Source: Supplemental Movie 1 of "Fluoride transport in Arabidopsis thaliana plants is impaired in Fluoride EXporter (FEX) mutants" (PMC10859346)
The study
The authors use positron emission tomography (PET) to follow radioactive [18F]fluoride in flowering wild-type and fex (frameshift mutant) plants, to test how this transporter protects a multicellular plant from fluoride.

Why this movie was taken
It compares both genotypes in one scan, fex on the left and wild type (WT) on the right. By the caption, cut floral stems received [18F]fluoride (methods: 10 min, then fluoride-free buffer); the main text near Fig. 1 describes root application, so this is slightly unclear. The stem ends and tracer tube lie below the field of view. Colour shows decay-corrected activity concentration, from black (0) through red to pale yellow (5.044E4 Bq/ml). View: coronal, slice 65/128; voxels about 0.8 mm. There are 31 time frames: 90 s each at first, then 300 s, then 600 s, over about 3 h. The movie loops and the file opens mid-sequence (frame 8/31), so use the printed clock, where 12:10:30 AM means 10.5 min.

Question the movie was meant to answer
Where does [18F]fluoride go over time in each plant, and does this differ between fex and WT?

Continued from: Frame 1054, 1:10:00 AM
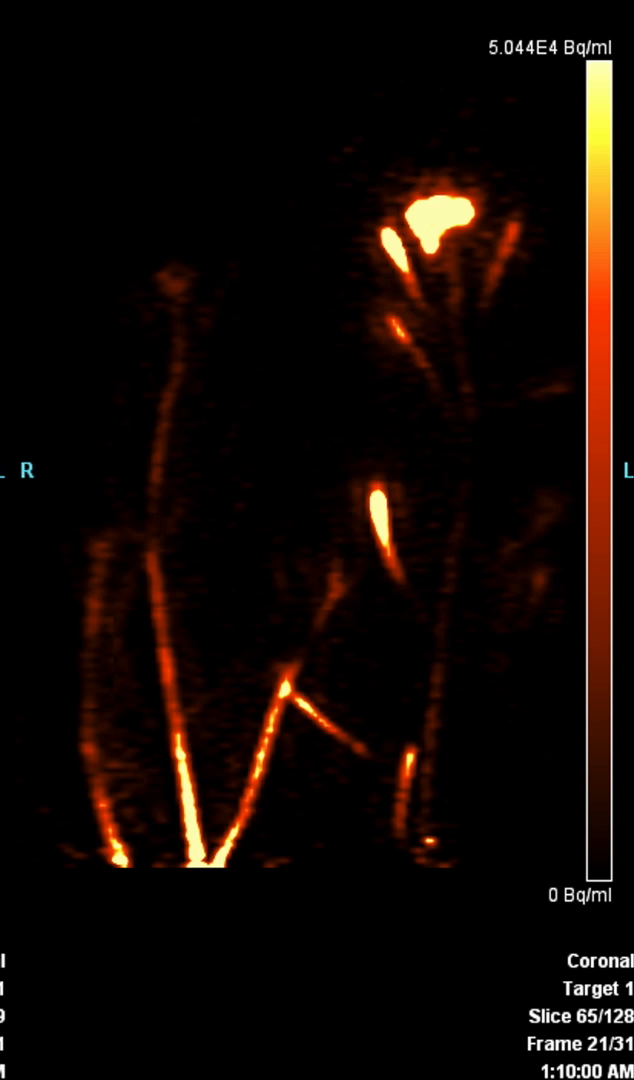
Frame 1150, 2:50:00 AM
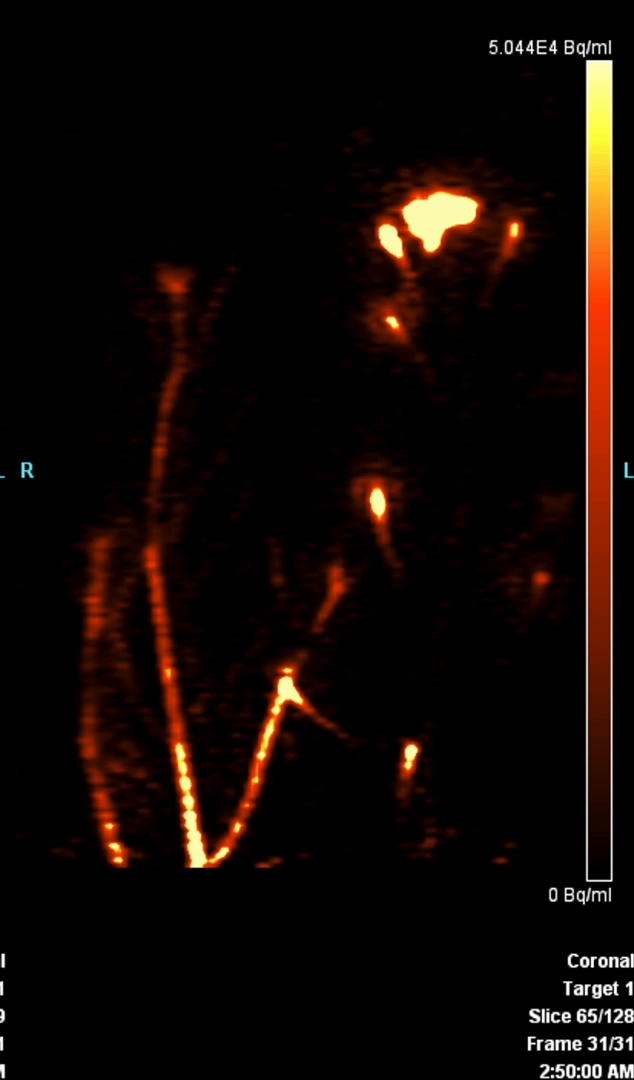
The *fex* shoot is still moving fluoride, but slowly and unevenly between stems. Over these 100 minutes, its outer stem loses a little activity at the base while its upper part gains. The leaning branch thins near its base too, as a slow chase by fluoride-free sap would produce. The tallest stem's saturated zone shrinks by about a fifth and becomes patchy but keeps its upper limit, and the faint tip nearly doubles, so retention is strongest there or flow is weakest.

The wild-type side organs finish draining from base to tip, including the low branch that shrinks to a spot. The thin organ crossing to *fex* does the same if its base lies at the wild-type stem: that end empties, and activity collects where it meets the leaning branch. It is therefore probably a wild-type organ whose tip overlaps *fex* in this slice. A *fex* side shoot would instead need fluoride to flow backward, against transpiration. Some node retention could still lie beneath the overlap, but the bright spot is not firm evidence for it.

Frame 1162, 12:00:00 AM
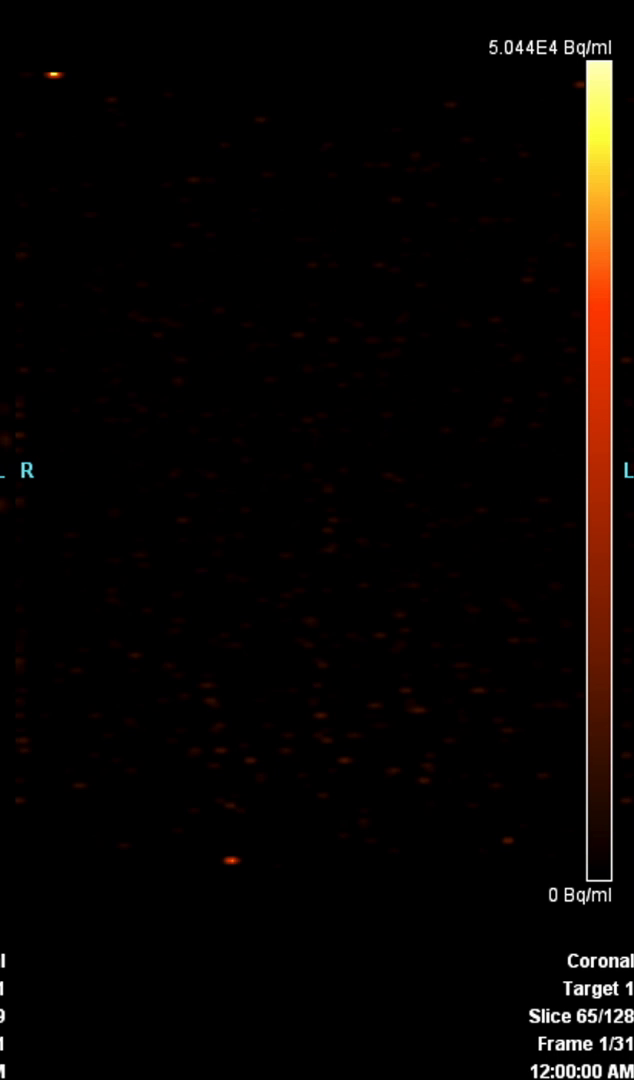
Neither shoot carries detectable fluoride yet: the loop has restarted at the scan's first 90 s window, so this blank image is the baseline, not clearance after 2 h 50 min. Both plants' stems, flowers and side organs are indistinguishable from counting noise. The stem and tip activity seen later therefore arrived during the scan, although very dilute tracer could be hidden here.

A brighter speck near the *fex* stem bases is not good evidence of entry, because an even brighter one lies far from either plant. Specks look denser toward the bottom, probably stray counts from a tracer tube already in place below the field.

The baseline also sharpens the timing. Wild-type xylem delivers visible fluoride in the next window, from 1.5 min, whereas *fex* first shows it about 3 min later. If exposure began together, *fex* has slower sap flow, a longer hidden stem path or more uptake by cells along the way; this blank window cannot separate them.

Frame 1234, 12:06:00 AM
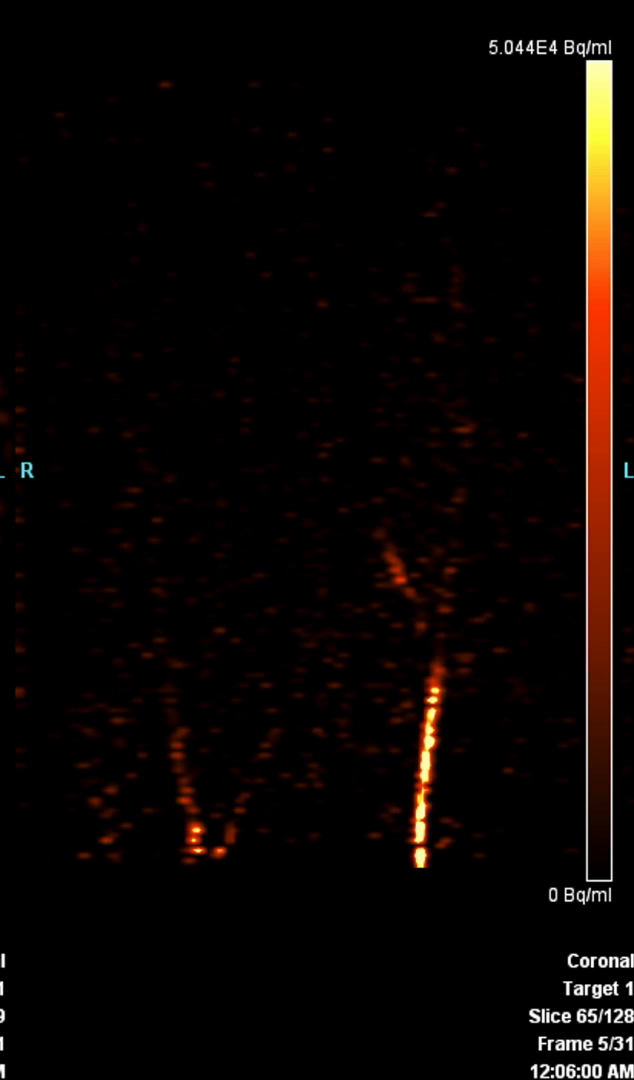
The wild type is already loading its stem tissue as well as carrying fluoride toward its tip. By 3 min, xylem has carried tracer through the whole lower stem in a base-to-top gradient, and by 6 min faint traces reach the upper shoot just below the flowers, while the flower cluster itself still shows none. By then the lower stretch is largely saturated and the first side branch is filling. Sap moving that fast should have renewed itself several times in the lower stem, so the continuing rise behind the front suggests that walls or cells are accumulating fluoride from passing sap; *Brassica* stems trap about 1.5% of passing fluoride per minute, probably in their walls (PMC4359769). An increasingly concentrated inflow would look similar.

*fex* shows no stem trace at 3 min, but by 6 min its tallest stem is moderately active at the base and fades upward over about a fifth of the field. The branch leaning toward the wild type is just emerging. This resembles the wild type about 3 min earlier. If these stems share one source of sap, splitting flow among them would slow delivery to each, a further alternative to reduced transpiration or greater cellular uptake without FEX.

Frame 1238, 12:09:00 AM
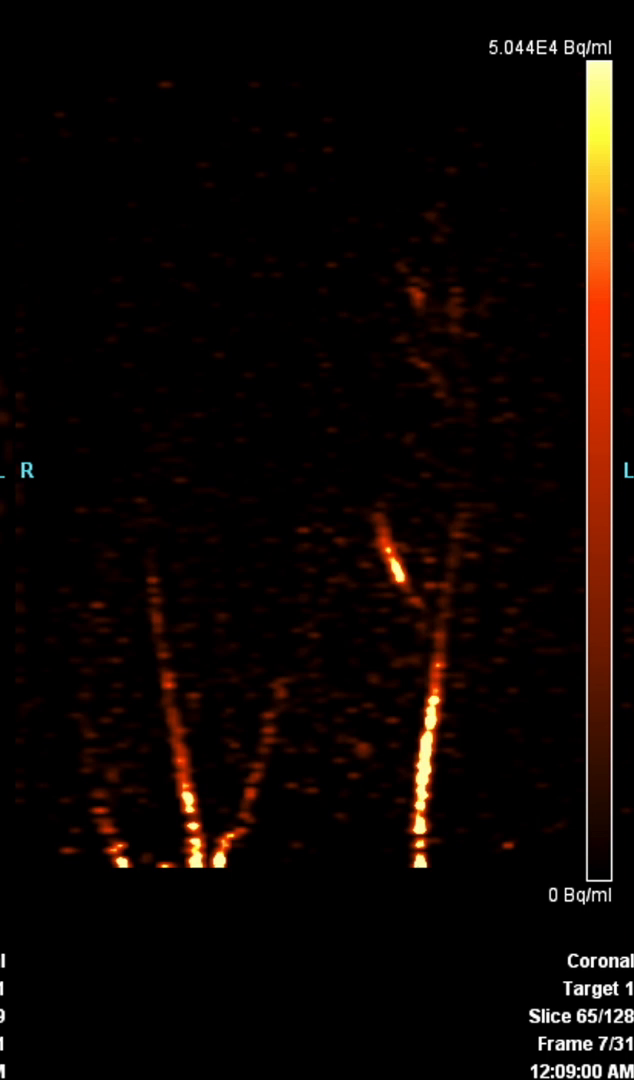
Both plants are still drawing in fluoride, but the *fex* shoot is filling as a slow, steep gradient while the wild type begins delivering along its whole route. In *fex*, the tallest stem's trace roughly doubles in length and its lowest part saturates, and the leaning branch and the outer stem also saturate at their bases and fade upward. These stems share a genotype yet differ in reach, so FEX loss alone does not set the speed. Sap flow in each stem, or the length of its hidden path, probably matters too.

In the wild type, the saturated stretch of stem broadens without rising, the side branch begins to saturate, and the first faint traces reach the flower cluster itself. Sap is therefore carrying more fluoride past the stem into outlying organs.

By 6 min the wild type had saturated far more of its stem than *fex* has now, so a constant 3 min delay alone does not fit if both receive the same inflow. Slower flow, repeated cellular uptake and release, or a later and weaker inflow could each leave less *fex* stem above the scale maximum.

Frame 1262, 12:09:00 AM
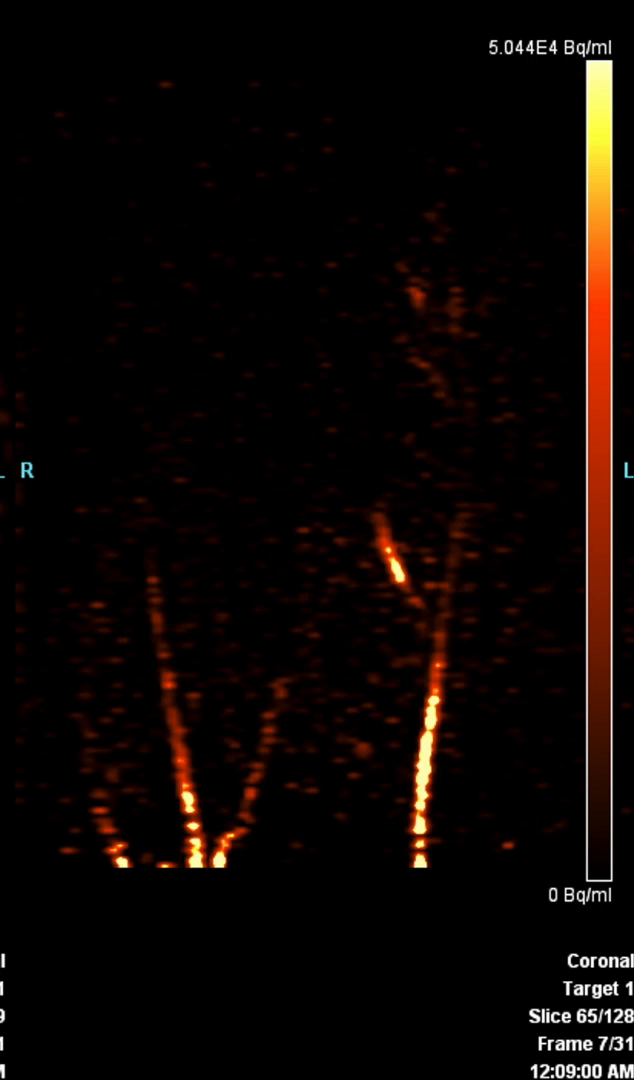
Neither plant's fluoride distribution has changed, because the scan is still showing the same 90 s window at 9 min. The *fex* stems keep their base-to-tip fade, and the wild type keeps its saturated lower stem, bright side branch and faint flower-cluster signal. This repeat is not evidence that transport has paused or reached a steady state, since no new counts have been added.

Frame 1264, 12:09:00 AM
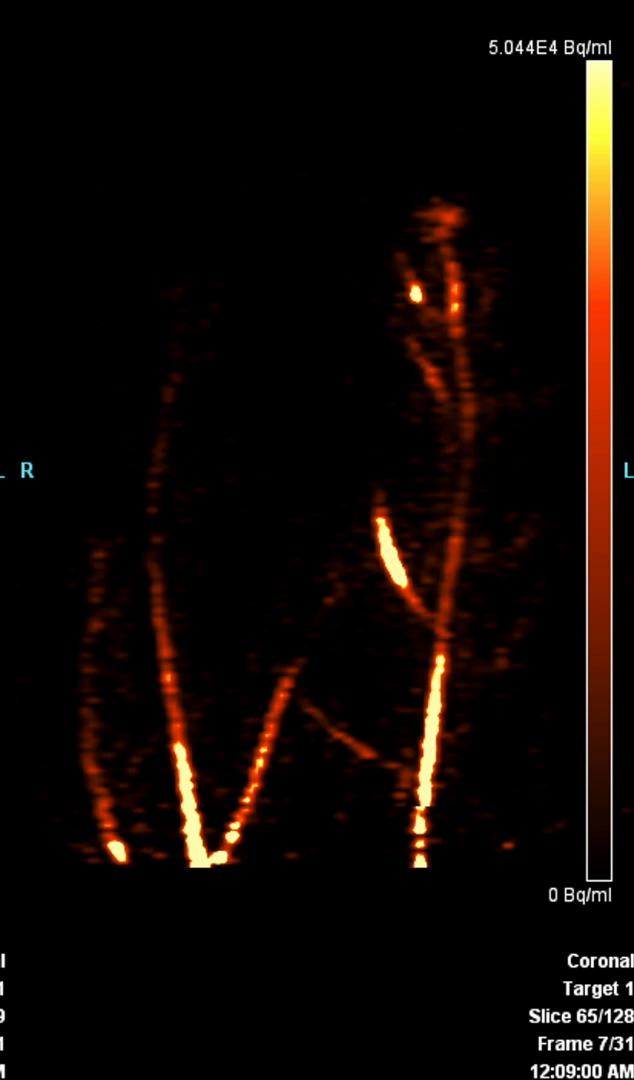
Both plants push fluoride farther up, in what is probably the 12 min window drawn over the 9 min one, so these gains took about 3 min. The patch around the wild-type stem base, below a sharp cut, is still old, so it cannot show washout.

In wild type, the xylem route to the flower cluster becomes continuous and the side branch saturates along most of its length. In *fex*, saturation climbs the tallest stem and the leaning branch brightens along its length, so its stems are still loading. Background counts fall sharply, consistent with removal of the tracer source near 10 min. Some of the new reach, such as the faint upper *fex* stem, may therefore be dilute fluoride previously lost in noise.

A thin organ now runs from beside the wild-type stem toward the leaning *fex* branch, brightest nearer the wild type and fading toward *fex*. It is probably a wild-type organ filling outward, so its activity says nothing about mobility in *fex*.

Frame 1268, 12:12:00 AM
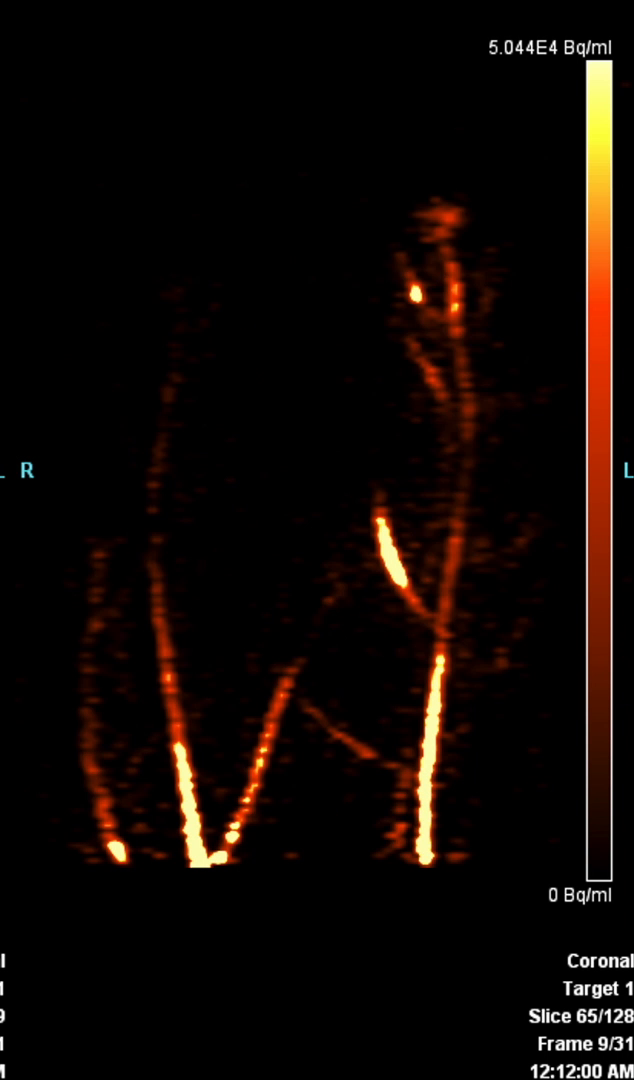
The wild-type stem base is still full of fluoride at 12 min, about two minutes after the probable switch to fluoride-free buffer. At 9 min its lowest part was broken into saturated beads, and it is now continuously saturated. Xylem sap crossed this stretch within minutes earlier, so clean sap could have arrived by now; fluoride held in walls or cells, or still draining from the hidden stem below, could keep it bright. Saturation could also mask partial washout. The base sits slightly to one side of its 9 min position, so some filled gaps may be stem shifted into the slice, not new loading.

A faint, broken strand now runs beside the wild-type stem from its base toward the organ reaching toward *fex*. It could be that organ's supply route, or a separate side organ of its own; either way it places the organ's near end at the wild type.

The rest of both plants is unchanged, since only the stem-base region was still waiting to be redrawn.

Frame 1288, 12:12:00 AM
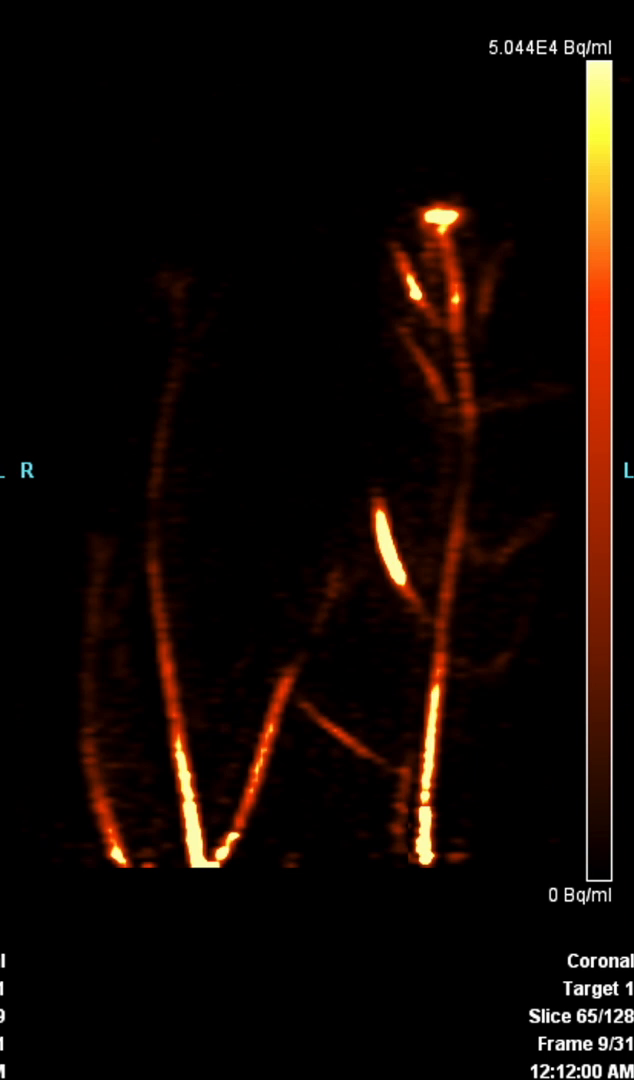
The wild-type plant is shifting fluoride from its stem into its flowers. The clock still reads 12 min, but most of the image has been redrawn from a later time point, probably the first 300 s frame at 15 min. The flower cluster goes from moderate to saturated, and a nearby side organ saturates farther toward its tip. Meanwhile, the saturated part of the lower stem narrows, becomes patchier and loses its upper end. Xylem sap is therefore probably delivering fluoride to evaporating tissue faster than the stem gains it. The lowest stem, below a sharp cut, is still the old image, so it cannot show whether clearance began at the base.

In *fex*, a dilute trace now defines the tallest stem's small branched tip, so its xylem route is open. Its saturated zone keeps its height and thins slightly, but the unsaturated stretch above does not dim. The thinning, and the smaller saturated patch at the outer stem's base, are therefore more likely smoother counting than clearance.

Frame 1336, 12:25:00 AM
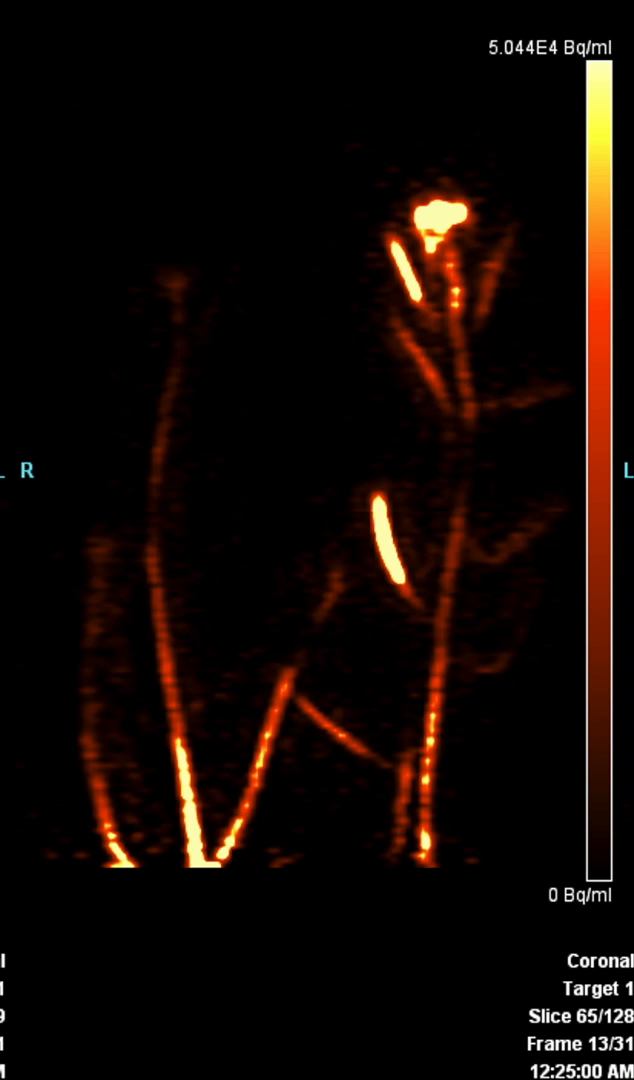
The wild-type plant is now flushing fluoride from its lower stem into its tip. At 15 min the stem base has broken into beads while the middle of the saturated stretch is still solid, but the stretch's upper end dims in step with the base, and by 25 min the whole lower stem is patchy. A clean-sap edge would clear the base first and the upper end last, so this order fits fading along the whole stem, with its brightest part leaving saturation last. Stem tissue releasing stored fluoride into sap would do this, though a fast edge could be blurred in 300 s frames. Meanwhile the flower cluster and its neighbouring side organ saturate over a larger area; the newest gain there probably comes from a still later time point, about 35 min. The strand beside the stem and the organ reaching toward *fex* also gain activity.

The *fex* stems are still being supplied: saturation lengthens at the outer stem's base and spreads in beads up the leaning branch, while the tallest stem barely changes. A late pulse draining from the hidden stem below, through slow sap or repeated cellular uptake and release, fits this.

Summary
Xylem sap, pulled mainly by transpiration, carries fluoride from the stem base. Walls and cells along the route can hold it; FEX, from other work, exports it from cells.

The first 90 s window shows no clear tracer in either shoot. Wild-type stem tracer appears in the 1.5 min window, with faint traces just below the flowers by 6 min and in the flower cluster by 7.5 min. *fex* first shows stem tracer at about 4.5 min and fills as steep base-to-tip gradients. Near 10 min, a drop in background noise suggests the switch to fluoride-free buffer.

The wild type then passes its pulse upward: its flower cluster saturates by 15–20 min. Its lower stem is patchy by 25 min, then fades along its length with a half-time of about 20 min, nearly clear by 70–90 min and at background by 170 min. Its side organs drain from base to tip, leaving compact, bright endpoints.

*fex* keeps saturated activity low in its tallest stem throughout, only slightly thinner and patchier late. The stretch above holds almost steady from 12 min on, while the tip rises slowly, more than threefold from 20 to 170 min, but stays faint. Its fluoride is therefore delayed or retained, but not wholly immobile.

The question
Partly answered. Where fluoride goes is clear: in wild type it passes through the stem to the flowers and side-organ tips, whereas in *fex* much stays in the lower stems. The 9 and 10.5 min frames show the early difference in reach; 25, 70 and 170 min show wild-type clearance against *fex* retention.

Why is not clear. Cellular trapping without FEX fits, but so do slower transpiration, flow split among several stems, or later, weaker uptake. The early *fex* lag makes these alternatives serious. One plant per genotype, a thin slice and scale saturation also limit the comparison, and PET cannot separate sap, wall and cell fluoride.

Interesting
1. Wild-type side organs clear from base to tip over hours, while the main stem largely empties by 70 min. Fluoride may ride slow sap to evaporating or water-secreting tips. The pattern is clear, the cause moderately likely. Test: varied humidity, a water tracer, and sectioned autoradiography.

2. Tracer keeps building in the wild-type lower stem behind the fast early front, then fades along its length, with no clearing edge. Even with FEX, stem tissue may reversibly hold fluoride; *Brassica* stems also trap some, probably in the walls (PMC4359769). Confidence is moderate, since rising inflow and drainage from the hidden stem look similar. Test: measured input, pulse-chase in short excised stems, and killed-tissue controls for wall binding.

3. The bright spot on the *fex* leaning branch probably belongs to the wild type. A thin organ joins it to the wild-type stem base; its activity starts nearest the wild type at about 12 min, moves along it over the next hour and collects at the spot, as in other wild-type side organs. Some *fex* node retention could lie underneath. Confidence in crossing is moderate to high. Test: neighbouring slices, CT, or separated plants.

